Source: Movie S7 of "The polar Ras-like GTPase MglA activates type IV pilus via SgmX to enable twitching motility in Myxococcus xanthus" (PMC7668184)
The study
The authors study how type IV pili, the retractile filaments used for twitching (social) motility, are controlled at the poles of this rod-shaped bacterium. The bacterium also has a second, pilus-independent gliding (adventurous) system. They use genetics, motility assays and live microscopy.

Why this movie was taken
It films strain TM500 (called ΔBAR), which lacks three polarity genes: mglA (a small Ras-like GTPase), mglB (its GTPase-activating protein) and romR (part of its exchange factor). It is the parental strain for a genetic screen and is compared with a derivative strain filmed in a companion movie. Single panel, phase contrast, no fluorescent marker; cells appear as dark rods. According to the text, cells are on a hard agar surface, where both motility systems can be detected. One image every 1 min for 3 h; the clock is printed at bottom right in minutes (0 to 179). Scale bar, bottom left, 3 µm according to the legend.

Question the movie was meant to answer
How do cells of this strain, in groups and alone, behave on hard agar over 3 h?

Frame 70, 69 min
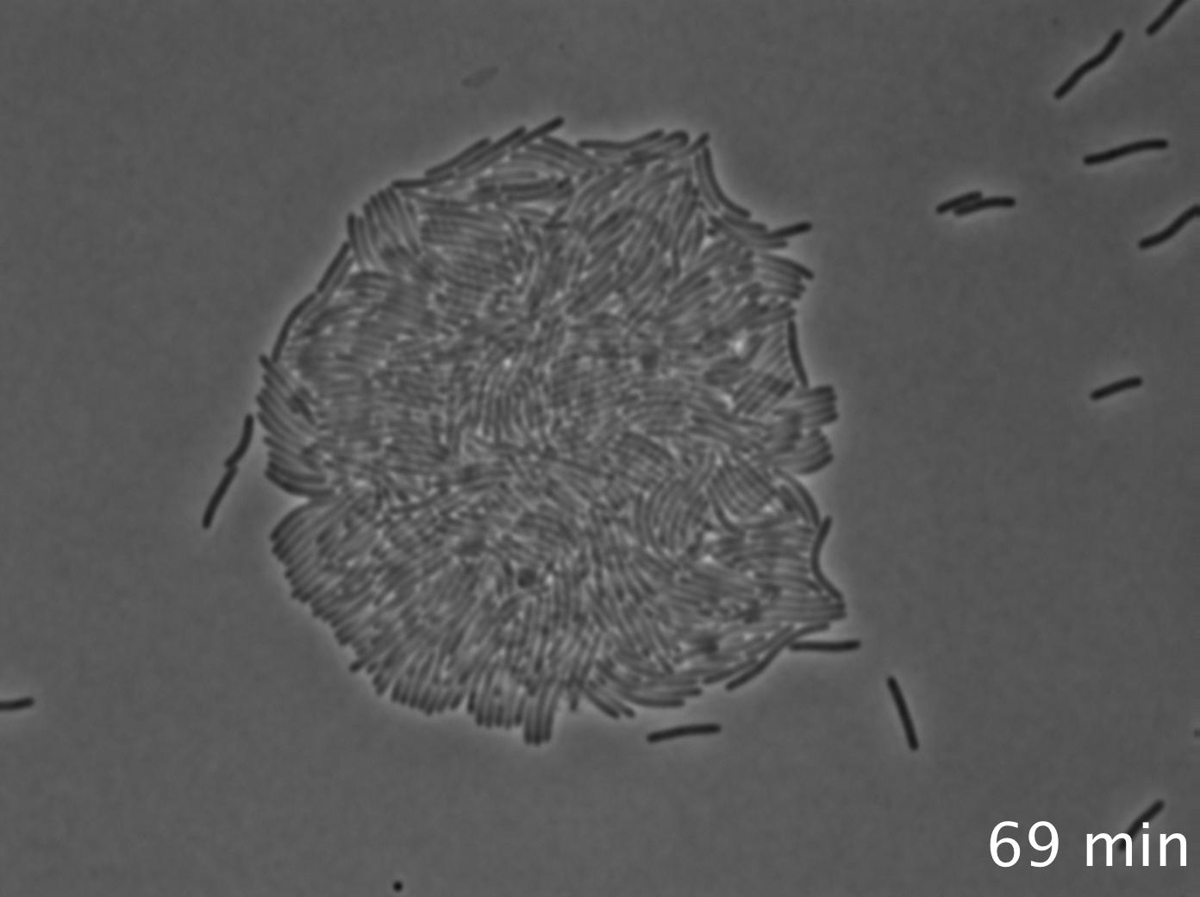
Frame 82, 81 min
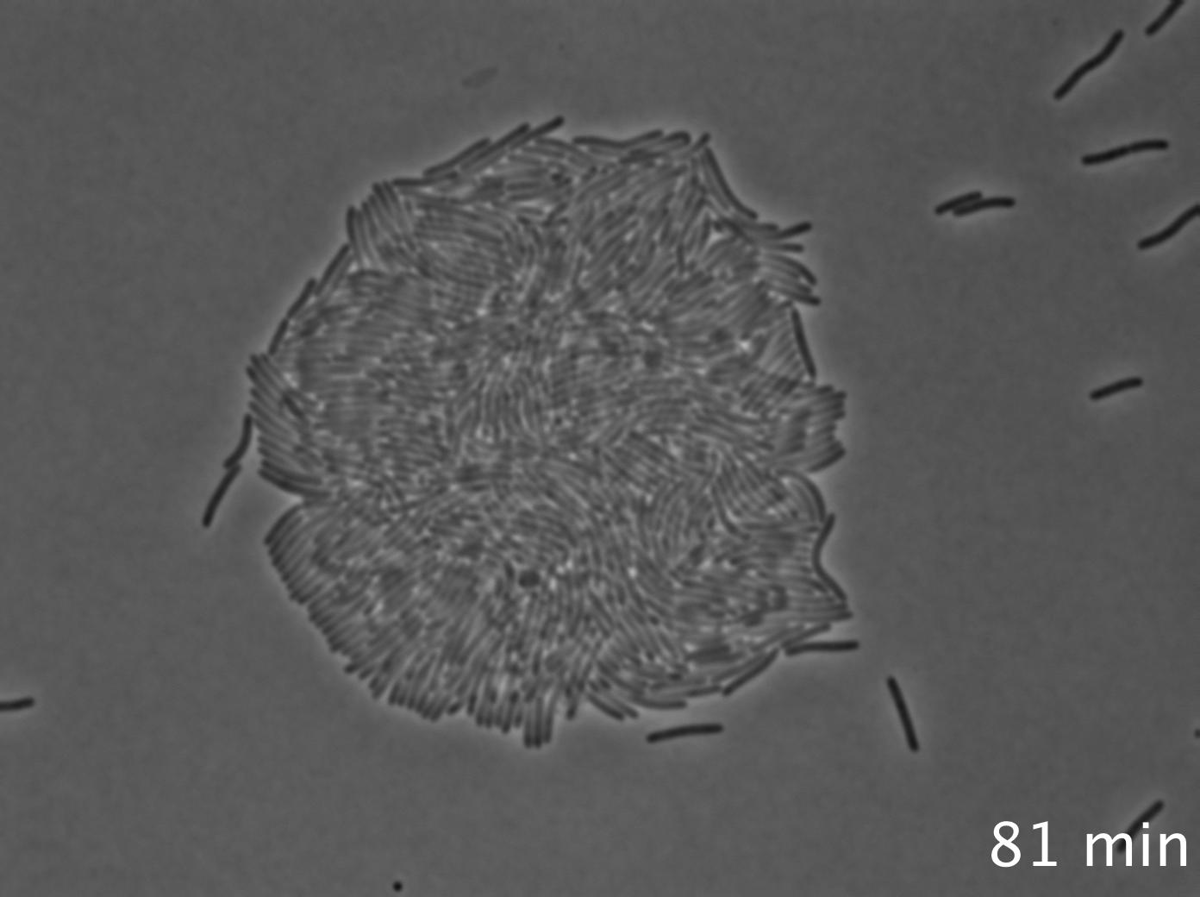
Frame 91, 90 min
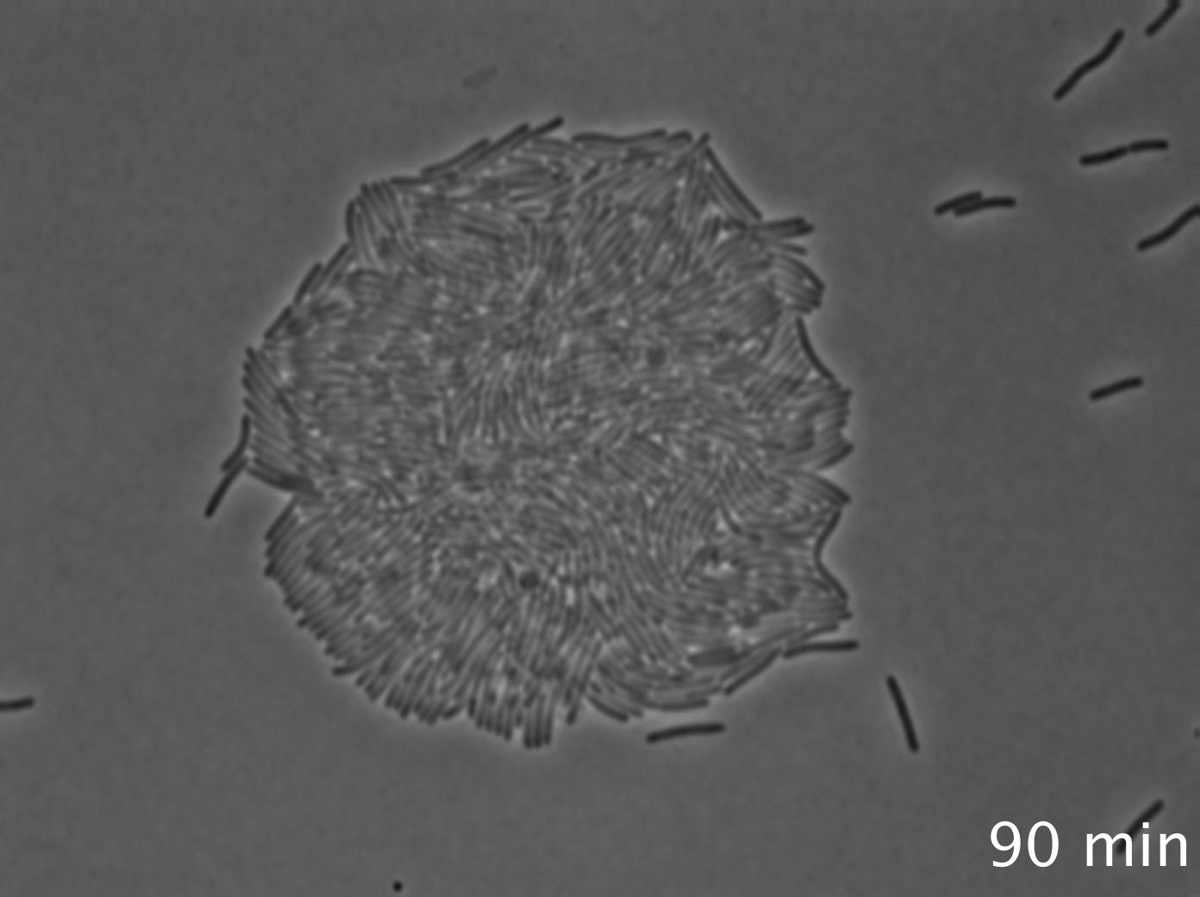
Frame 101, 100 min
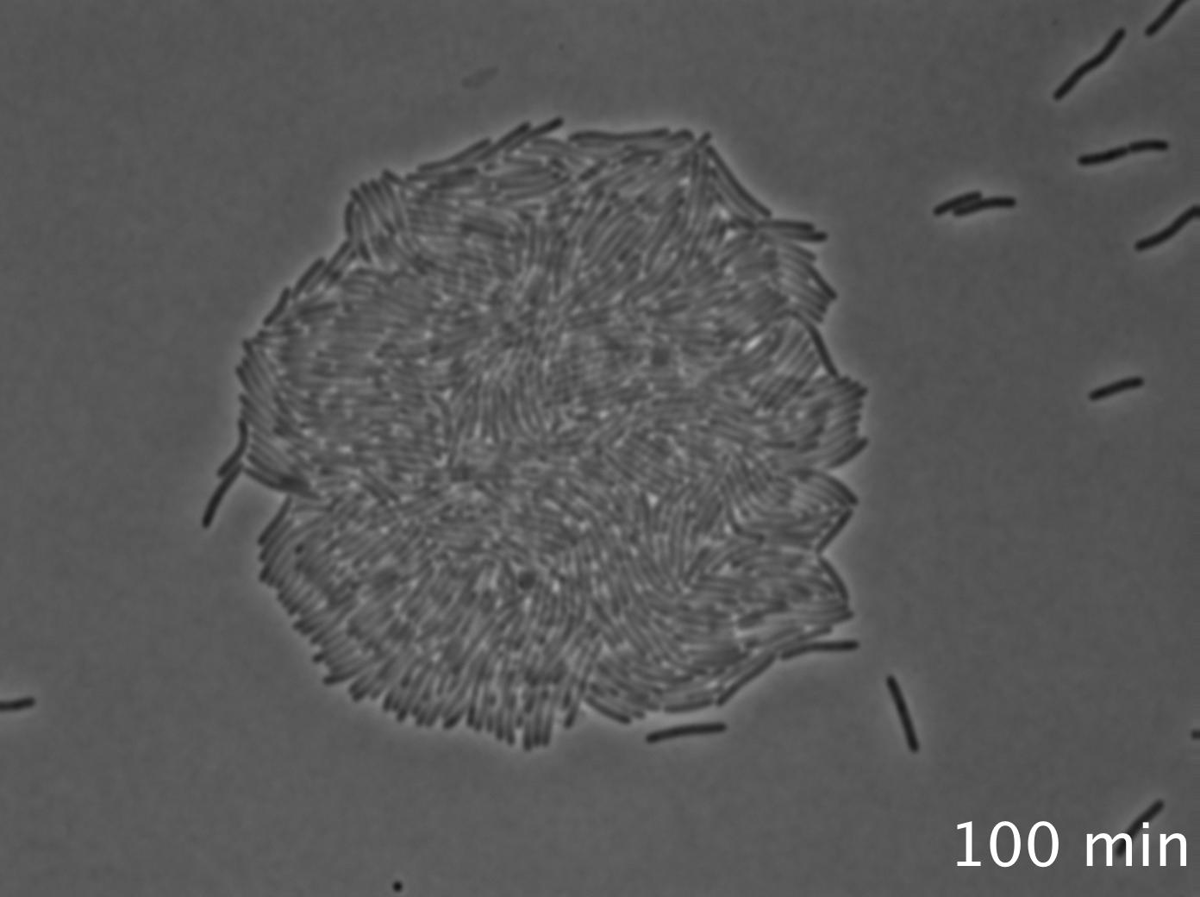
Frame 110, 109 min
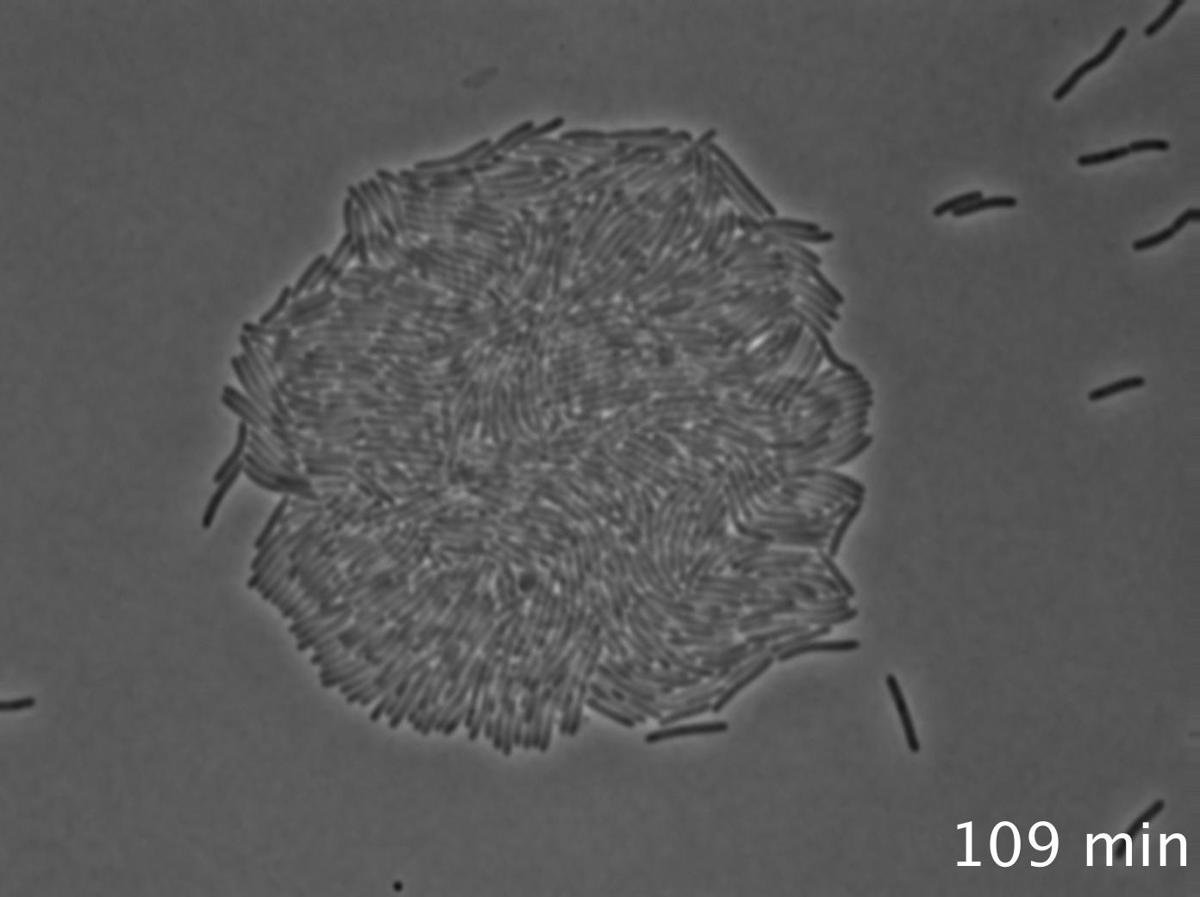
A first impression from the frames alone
Two dark spots act as tracers: the interior seems to stretch as anisotropically as the whole group. Seen: the upper spot can be followed through the close-ups from about 66 to 179 min, drifting smoothly outward. My rough reading of the sheets is that its separation from the lower spot grows by about 40% along the group's fast axis and about 10-15% across it. The outline widens by about 33% and 13% over the same interval. Inference: expansion is spread through the whole layer, not produced by cells crawling or being pulled at the rim, and the cause of the anisotropy acts in the interior too. This separates uniform growth from edge-driven spreading, which the notes left open. Caveats: there are only two tracers, and the lower spot is lost around 118 min and assumed to be the same one when it is seen again.

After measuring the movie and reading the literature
Group that cannot crawl expands throughout by growth
In one group of bacteria that cannot crawl, the whole sheet, centre included, grew in area by nearly half in about two hours, at a rate close to that of nearby single cells, and it stretched more sideways than up and down, though less unevenly in the middle than at the outline.

What cannot be tested comes first: this is one group in one movie, with no growth-arrested control and no force or substrate measurement. The cause of any directional bias is therefore open.

The ΔBAR strain cannot crawl, and the paper uses the movie only to say so (19). The first reader used two dark spots to ask whether widening comes from the rim or the whole body.

Both spots are real and continuous (6, 7). Their separation grows 40% across and 12% down (10), as reported, and the lower spot is never truly lost. But two spots cannot give an interior strain: an oblique pair mixes stretch with shear, and similar pairs range from 1.07 to 1.60 in x-stretch (12). I therefore integrated optical flow over the sheet, after checking it on synthetic strains (12) and against the spots (10, 11).

The first part of the interpretation holds. Between frames 66 and 180, area grew 1.51-fold over most of the group, 1.48-fold deeper and 1.45-fold in the core, against 1.48 for the outline (11, 12), and 1.46-1.64-fold in four of four sectors (34). Expansion is spread through the layer. That growth drives it is inferred: four of four measurable isolated cells or pairs enlarged 1.33-1.48-fold (16), 1.37-1.55-fold in four of five by a second measure with the fifth cut off (34), and local stretch follows local cell direction in three of three windows (30).

Some results go against this. Before frame 66 isolated cells grew only 2-9% (34) while the group grew 15% (11), and early flow is faster than the outline growth (11, 30). Rim forces or looser packing may contribute then. A smooth affine flow leaves 28-44% of the motion unexplained (17).

The second part is overstated. The horizontal-to-vertical stretch ratio is 1.18 for the outline (11), 1.16 over the sheet, 1.10 inside and 1.07 in the core; in the innermost zone isotropy is not excluded (12). Outside the core the bias has the same sign in 11 of 11 windows, with 10 of 11 clear of zero. In the core only 4 of 11 are clear and the axis wanders (34).

Mean cell alignment explains roughly a sixth of the bias (13). A pressure model using the outline predicts a reversal that is not seen (17). Surface or rim resistance and chance remain.

The paper neither reports nor plots this (18, 19, 23, 24, 35, 36). Uniform growth-driven expansion is established in E. coli, most closely in PMC6180060 (25), and also PMC5856753 (31). What is left as new is the M. xanthus instance and an unexplained directional bias in one group.

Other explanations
1) Rim crawling or pulling as main source. Against: interior J 1.45-1.48 (12), growth of isolated cells (16, 34). About 0.04. The early excess of group over isolated cells and the rise of anisotropy towards the rim leave a minor contribution of rim forces, or loosening or spreading of the packing, possible.
Causes of the directional bias, none of them shown:
2) Mean cell alignment: accounts for only about 12-20% of it (13); mean order is near zero or negative in the core. About 0.15.
3) Pressure flow set by the outline shape: predicts anisotropy +0.06 at frame 66 falling to -0.11 at frame 176, observed +0.04 to +0.48 (17). About 0.05.
4) Uneven surface, liquid film or rim resistance: untested, no direct evidence. For: bias in x already in frames 2-28 (30) and in 11 of 11 later windows at depth >100 px (34). Against: core axis not steady (34), strength varies from 0.04 to 0.41 between times (17). About 0.4.
5) Chance history of cell patches in this one group: about 0.4; one group cannot exclude it.
6) Drift or tracking artefact: rejected by static cells and synthetic strain (4, 12).

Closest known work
Nearest: PMC6180060 (opened, passages): 32 growing E. coli monolayers; growth rate constant in space, radial velocity linear with radius ('Hubble' expansion). Same: distributed, growth-driven expansion. Differs: colonies from a few cells that become less anisotropic; here one large M. xanthus group passes from tall to wide. Left as new: the M. xanthus instance and the directional bias in one group.
PMC5856753 (opened, passages): elongation uniformly drives microcolony expansion; alignment and adhesion set shape anisotropy. Differs: here mean alignment accounts for little.
PMC8963879 (opened, passages): expanding colonies have a linear velocity profile, mainly in simulation.
PMC4928896 (opened, passages): M. xanthus colony expansion by growth, motility and EPS; no internal strain map in the passages read.
PMC11752065, PMC11754464: search listing only, not opened.

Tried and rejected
First outline segmentation caught the printed clock (2), replaced (11). First isolated-cell boxes failed (14), replaced (16) and repeated by a second method (34), where one object (B1125) was cut by its box and is not counted. Two-spot inference: among 964 overlapping material pairs with similar starting separation, the middle 95% of x-stretch is 1.07-1.60 and 22% reach the spots' x:y ratio of 1.245 (12); one oblique pair also mixes shear with stretch. Pressure model rejected (17); it fitted no better than uniform dilation (R2 0.52-0.59 against 0.51-0.65). Mean-alignment model insufficient (13). The far-right background box in a check was discarded: it gave x 0.76 because the group moves into it. My first draft said the bias keeps its axis and that group growth equals single-cell growth; a check limits the first to outside the core and the second to after frame 66.

